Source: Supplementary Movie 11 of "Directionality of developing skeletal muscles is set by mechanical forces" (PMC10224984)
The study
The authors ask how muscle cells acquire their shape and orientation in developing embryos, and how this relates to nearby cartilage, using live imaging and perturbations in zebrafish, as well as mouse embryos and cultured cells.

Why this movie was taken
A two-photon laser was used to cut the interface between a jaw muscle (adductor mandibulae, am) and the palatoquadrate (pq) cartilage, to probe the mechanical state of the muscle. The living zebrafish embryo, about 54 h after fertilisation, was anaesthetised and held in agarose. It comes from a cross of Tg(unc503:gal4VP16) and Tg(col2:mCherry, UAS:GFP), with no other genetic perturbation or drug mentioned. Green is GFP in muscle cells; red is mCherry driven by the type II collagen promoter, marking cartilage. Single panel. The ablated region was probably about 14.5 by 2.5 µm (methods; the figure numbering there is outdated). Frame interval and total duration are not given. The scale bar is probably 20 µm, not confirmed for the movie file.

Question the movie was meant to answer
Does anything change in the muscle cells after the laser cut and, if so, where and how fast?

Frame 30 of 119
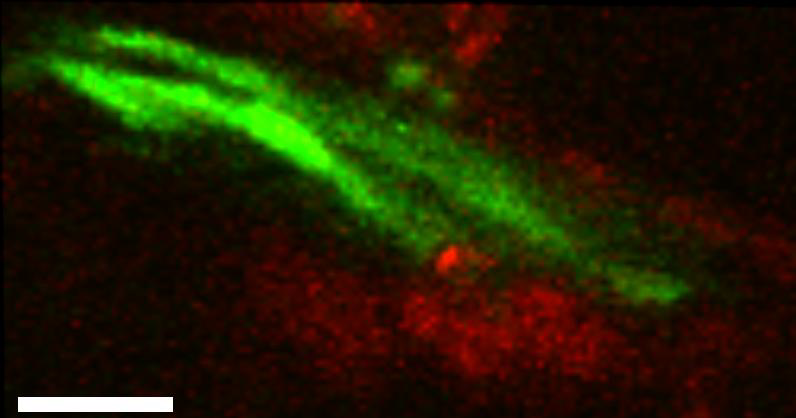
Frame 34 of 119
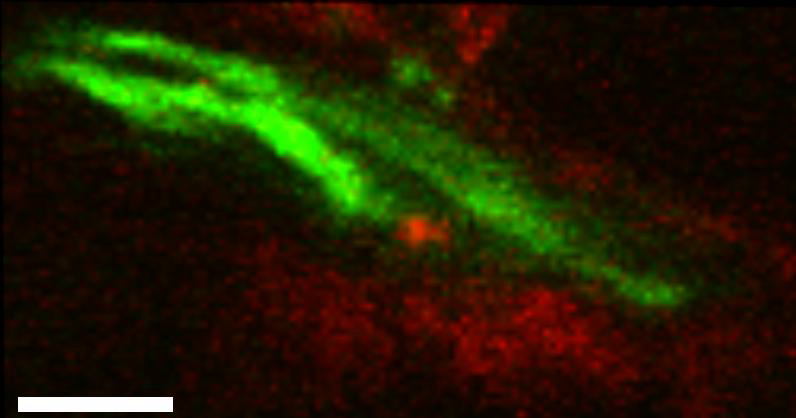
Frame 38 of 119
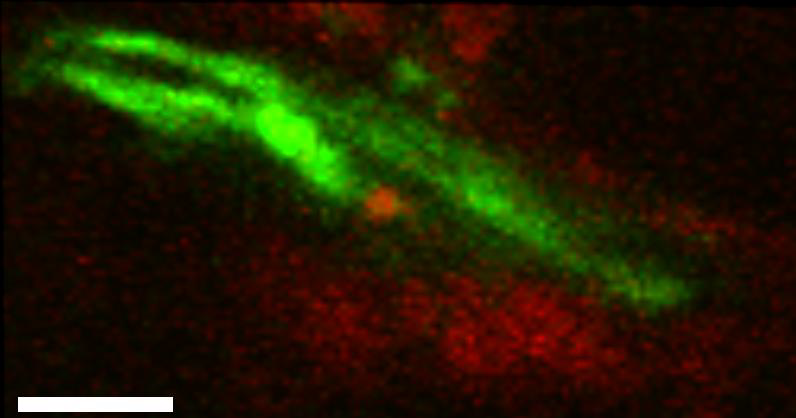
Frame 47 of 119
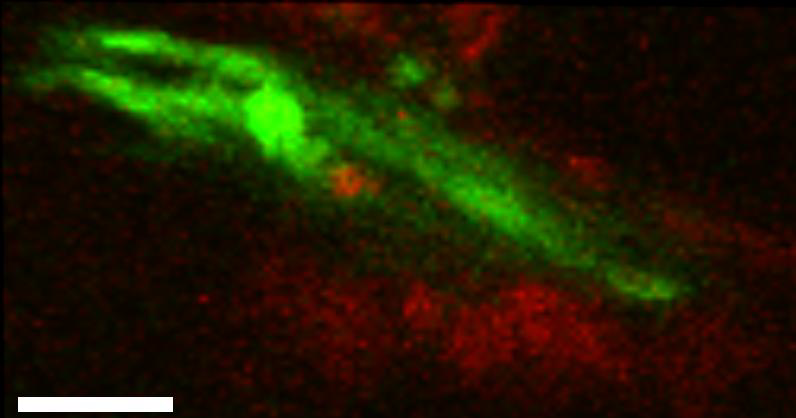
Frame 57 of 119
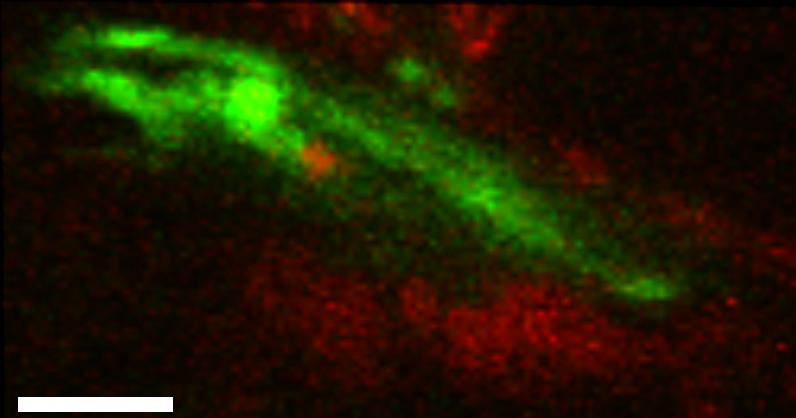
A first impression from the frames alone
Retraction runs in two regimes with a sharp slowdown, rather than one smooth relaxation. Seen: if the bar is 20 µm, the damaged end moves at about 1.4 µm per frame over frames 30-38. It drops to about 0.5 by frames 41-44, stays near 0.4-0.5 for about 20 frames, then fades and stops by about frame 77. The first drop falls in the same few frames in which the cell middle becomes a distinct swelling. Established: a simple spring against drag decelerates continuously from release. Inference: the fast phase may be elastic release or a contraction burst, and the slow phase a steady actomyosin pull, peeling of adhesions, or dragging of a bulky rounded body. The slowdown may start when the wide body jams against neighbouring cells.

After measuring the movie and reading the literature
Cut jaw muscle cell retracts in two stages
In the one cell filmed, a zebrafish jaw muscle cell cut from its cartilage by laser pulled its damaged end back quickly for about five seconds and then slowly for about fifteen more, while the opposite side was first drawn inward by a few micrometres, which hints at injury-triggered contraction on top of elastic recoil but does not prove it.

What causes the two speeds could not be tested: there is one filmed cell, and no calcium, myosin or age comparison for this cut. What can be tested is the motion.

A zebrafish jaw muscle cell was cut from its cartilage by laser. The first reader saw the damaged end pull back fast, then slowly. I confirm that in 1 of 1 cell. Frames are 0.5 s apart and landmarks do not drift. The end travels at about 2.5 µm/s for five seconds, then about 0.85 µm/s, and stops roughly 20 s after the first post-cut frame. A single exponential fails, and simulated single-exponential data never favoured a broken line. Against a sharp corner, a 4 s exponential plus constant speed fits the whole run equally well.

The stages differ in where the cell changes. At first the bright middle shows no net movement and the cut side collapses towards it; later the whole swollen middle slides towards the far side. That is the reverse of jamming, and rounding is gradual.

The far side also moves. With a pre-cut baseline, the lower strand's far edge shifts inward 1.6-2.1 µm by frame 44 at all five thresholds, and its mid-part 4 µm, while fixed spots stay still and uncut muscle drifts the other way. My earlier tip estimate of about 4 µm was too large. The mid-part returns; at the tip itself the return is unclear, and the far strand dims, so focus may contribute.

Inference: a cell merely released from tension should let its far anchor relax outward. In fly myotubes, cuts before myofibrils form do that, whereas lesions made once immature myofibrils exist cause contraction with ends moving inward and a calcium rise (PMC5399620). Large laser wounds in zebrafish fibres also lead to contraction (PMC5031802). I put contraction at about 45%. Against it, the paper's ten-embryo mean has about two thirds of its 8 s displacement before the first image, as elastic recoil would, and multi-time passive recoil remains possible at about 33%.

The source paper reports and plots slowing to 8 s and calls it viscoelastic, so slowing is not new. I found no mention there of the held middle or the inward far side. The authors' evidence of prior tension is not contradicted, since the earliest displacement can still be recoil. Deciding tests: track both ends in their ten cuts, image calcium, block myosin acutely, and cut before myofibrils form.

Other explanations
(a) Passive recoil with more than one relaxation time (the authors' viscoelastic view, extended): about 33%. For: exponential plus constant speed fits equally well; large early displacement in Fig. 4h. Against: far side moves inward; no early deceleration. (b) Steady active pull, adhesion peeling or drag as the separate cause of the slow phase without an earlier contraction: about 10%; untested. (c) Jamming of the swollen middle: about 6%. Against: the middle translates once the tip slows; rounding is gradual, bright-body length 15.1 µm at frame 36, 12.0 at 40, 10.1 at 44, 7.9 at 48. For: some overlap in time with the slowdown remains. (d) Uneven timing, drift or splice: about 3%. (e) Spot is debris not tied to the cell: about 3%; it travels just beyond the green tip in frames viewed.

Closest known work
Nearest: PMC5399620 (opened), Drosophila abdominal myotubes. Same: laser lesion of developing muscle; early complete cuts recoil with ends moving outward, whereas lesions once immature myofibrils exist give contraction with ends moving inward and a Ca2+ rise. Left as new here: a vertebrate jaw muscle cell cut at its cartilage attachment, and the two-speed record with a held, then sliding, middle (1 cell). PMC5031802 (opened): large laser lesions of zebrafish myofibres lead to secondary Ca2+ influx and contraction; repair focus. PMC4559901 (opened): severed stress fibres fitted by one Kelvin-Voigt exponential with a non-zero intercept; different system. PMC10499977 (abstract only): hypercontraction attributed to Ca2+ influx in toxin-damaged fibres.

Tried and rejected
Free double exponential: degenerate, no gain; linear deceleration and power law: worse BIC. First far-end finder with relative threshold hit the path start and failed, replaced by a check. Far-end threshold tests disagree after frame 52 (from -5 to +3.5 µm), so no claim is made there at the tip. Upper-strand edges jump by 5-6 µm between thresholds and its template correlation falls to 0.52, so it is weak evidence. 'Swelling sets the break' rejected as unsupported. Movie 12 cannot test it. Searches for two-stage recoil in vertebrate muscle cells found no direct match.

